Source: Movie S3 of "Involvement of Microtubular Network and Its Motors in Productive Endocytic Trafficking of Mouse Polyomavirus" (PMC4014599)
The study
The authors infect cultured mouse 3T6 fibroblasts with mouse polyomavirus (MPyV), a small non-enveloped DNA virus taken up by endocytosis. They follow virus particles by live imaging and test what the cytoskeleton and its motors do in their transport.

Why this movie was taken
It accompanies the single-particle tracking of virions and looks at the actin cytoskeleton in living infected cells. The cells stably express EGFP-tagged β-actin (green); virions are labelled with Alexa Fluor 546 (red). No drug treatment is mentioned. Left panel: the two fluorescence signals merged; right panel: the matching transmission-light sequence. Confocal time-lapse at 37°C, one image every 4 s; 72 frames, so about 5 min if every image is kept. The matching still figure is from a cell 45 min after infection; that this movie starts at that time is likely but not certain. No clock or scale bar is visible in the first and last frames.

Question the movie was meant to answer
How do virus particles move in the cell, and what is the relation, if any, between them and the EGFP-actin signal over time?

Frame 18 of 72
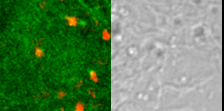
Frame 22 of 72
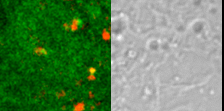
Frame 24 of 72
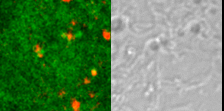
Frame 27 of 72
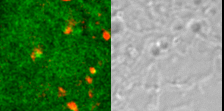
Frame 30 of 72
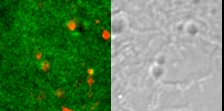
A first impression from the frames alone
Virions, actin patch and small dark body all revolve the same way round the large vacuole, as if the complex rolls. Frames: relative to the large vacuole, three attached elements move round in the same sense, counter-clockwise as displayed. The small dark body goes from upper-left or left (to about frame 30) to lower-left (37-39), below (45), then right (51-57). The virions go from left (22-37) to lower-left or below (45-47), then right (51-57). The actin patch goes from upper-left (18-22) to lower-left (24-30), below (31-41), then right (45-47). In frames 59-72 the small body and virions partly swing back the other way. The earlier notes treated these as separate pivots and slides. Established knowledge: cargo carried by several motors can rotate or roll on a microtubule. Inference: one slow, reversible roll of the vacuole with its attachments could explain many of the changes in actin position (ahead, beside, behind) without any change in actin function. The vacuole simply sliding past slower virions could mimic part of it.

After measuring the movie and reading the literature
Touching vesicles with virus and actin turn together
In one stretch of one movie of a living mouse cell, a large vesicle's small docked partner, the virus particles beside it and one patch of actin swing round it by about half a turn and then partly back, but a second actin patch does not keep step, so this looks more like a touching pair being pulled about than a solid ball rolling.

Limits first. This is one vesicle complex in one cell. The decisive tests (depth, a membrane marker, labelled microtubules, motor or actin inhibition) cannot be run on this movie, so contact, tethering, motors and torque are untested.

What is seen. A small dark body joins labelled virions by about frame 16 and settles about 12 px from a large vacuole at about frame 30. From frame 30 to 56 the small body, virions and vacuole-side actin turn counter-clockwise about the vacuole by +211°, +235° and +164°, and by frame 72 they return by 130-142°. Steps of small body and virions correlate at 0.88, small body and actin at 0.75. If the second body kept its own movements but was merely leashed to the vacuole, these would be about -0.07 and 0.39 (p below 0.001 and 0.012). So the first reader's observation is there, but attachment begins at about 28-30, not 18, and virions and small body (5 px apart) are largely one object.

What counts against one rolling body. The net turn of the actin patch is no closer to the small body's than the leash alone predicts. The opposite actin patch turns +89° over frames 24-42 while the near patch turns +29° and the virions -15°, without step-to-step agreement; over 30-42 the totals are closer. The near patch's lead over the virions, steady at 61-71° in frames 30-50, then collapses. The member that moves also changes: the small body, then the vacuole, then the small body.

Reading. A touching pair re-oriented by changing pulls, carrying virions and a nearby patch, fits best (about 0.6). Passing bodies at different depth or independent motion come next (about 0.2), then a single rigid roll (about 0.15).

Does it recur? The two other movies cannot show it (0 of 2 testable). The one other pair in this movie also revolves, +356° in frames 19-40, out of step with the first (r=0.14). Its virions and actin follow it in frames 5-20, mainly through one reversal, but go the other way in 20-27. So pair rotation is 2 of 2; lasting three-element co-rotation is 1 of 2. No preferred direction is established.

Known? Figure S2 pictures the rearrangement; Figures 1 and 2 and the text passages read give no angles or rotation. The nearest opened paper, PMC9512794, measures rotation of single phagosomes in transport. What is left is a modest descriptive case, and a caution: the place of actin relative to an endosome can change because the complex turns.

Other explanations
1. One rigid roll of the vacuole carrying everything (first reader). For: near-constant A-X lead in frames 30-50; joint reversal after 56; the opposite patch has a similar total in frames 30-42 (+55° against +35 to +58°). Against: over 24-42 that patch turns +89° against +29° and -15°, with no step-to-step agreement; A's lead collapses after 50; angular speed is only weakly related to vacuole speed (rho 0.32, p=0.08); rotation is about the optical axis, which needs a track beside the vacuole rather than beneath it (inference). The opposite patch may be a separate or treadmilling structure. About 0.15.
2. The vacuole slides past slower virions at another depth, or the bodies move independently nearby. For: in frames 42-56 nearly all the C-angle change comes from vacuole motion; A's net turn fits the leashed null; disjoint-segment correlation is about 0 there. Against: V-C stays at 10-13 px with no overlap in the image; C moves 20 px and X 27 px in that interval; C does the turning in 30-42 and 56-72; frame-to-frame correlations exceed the null over 30-56. No z data. About 0.2.
3. Shared-centre or tracking artefact. Against: jitter and leashed nulls lie below the observed correlations over 30-56; using the hole in the green channel as a second centre gives 0.76 (C-X) and 0.51 (C-A). Residual risk: identity of C across fast jumps at 30-32 and 60-61. About 0.05.

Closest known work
Nearest opened: PMC9512794. It measures translation and rotation of individual phagosomes in macrophages with 'snowman' two-particle sensors. Same: a micron-scale endocytic compartment turning during transport. Differs: engineered particle inside, no virus, no docked vesicle, no actin patch. Left as new: only the description, in one complex, of virions, a touching vesicle and one actin patch turning together and back.
Also opened: PMC11304332 (intermittent, serially correlated angular steps of nanorod endosomes in pause and run, attributed to motor exchange and tug-of-war; single endosomes); PMC5638882 (nanorod vesicles rotating near microtubules); PMC3088656 (simulated motor-carried cargo that translates and rotates; theory); PMC9845747 (review; words searched gave only a reference-list hit).
Abstract only: PMC8186482 (tethered late endocytic organelles); PMC5927470 (actin patches on the Coxiella vacuole as preferred sites of vesicle fusion).
Nine searches found no paper on co-rotation of virions, a docked vesicle and actin; one search of the ten was left unused.

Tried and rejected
- Strict rigid-body roll as sole account: the opposite actin patch was out of step over 24-42, though its total agrees over 30-42.
- Roll without slip: rho 0.32, p=0.08; arc 42 px at 7 px radius against a 92 px path.
- Common flow turning both pairs: r=0.14.
- Shared-centre noise and leashed independent motion: below observed step correlations in 30-56, but not for A's net turn and not clearly for C-X in 42-56.
- One-way rotation as exceptional: p 0.005 to 0.14 depending on the null; left pair p=0.12.
- Left pair as a full replicate: fails in frames 20-27; virion angles after about 27 are contaminated by the middle pair and were not used.
- Automatic C track fused with V after frame 42; re-seeded by hand.

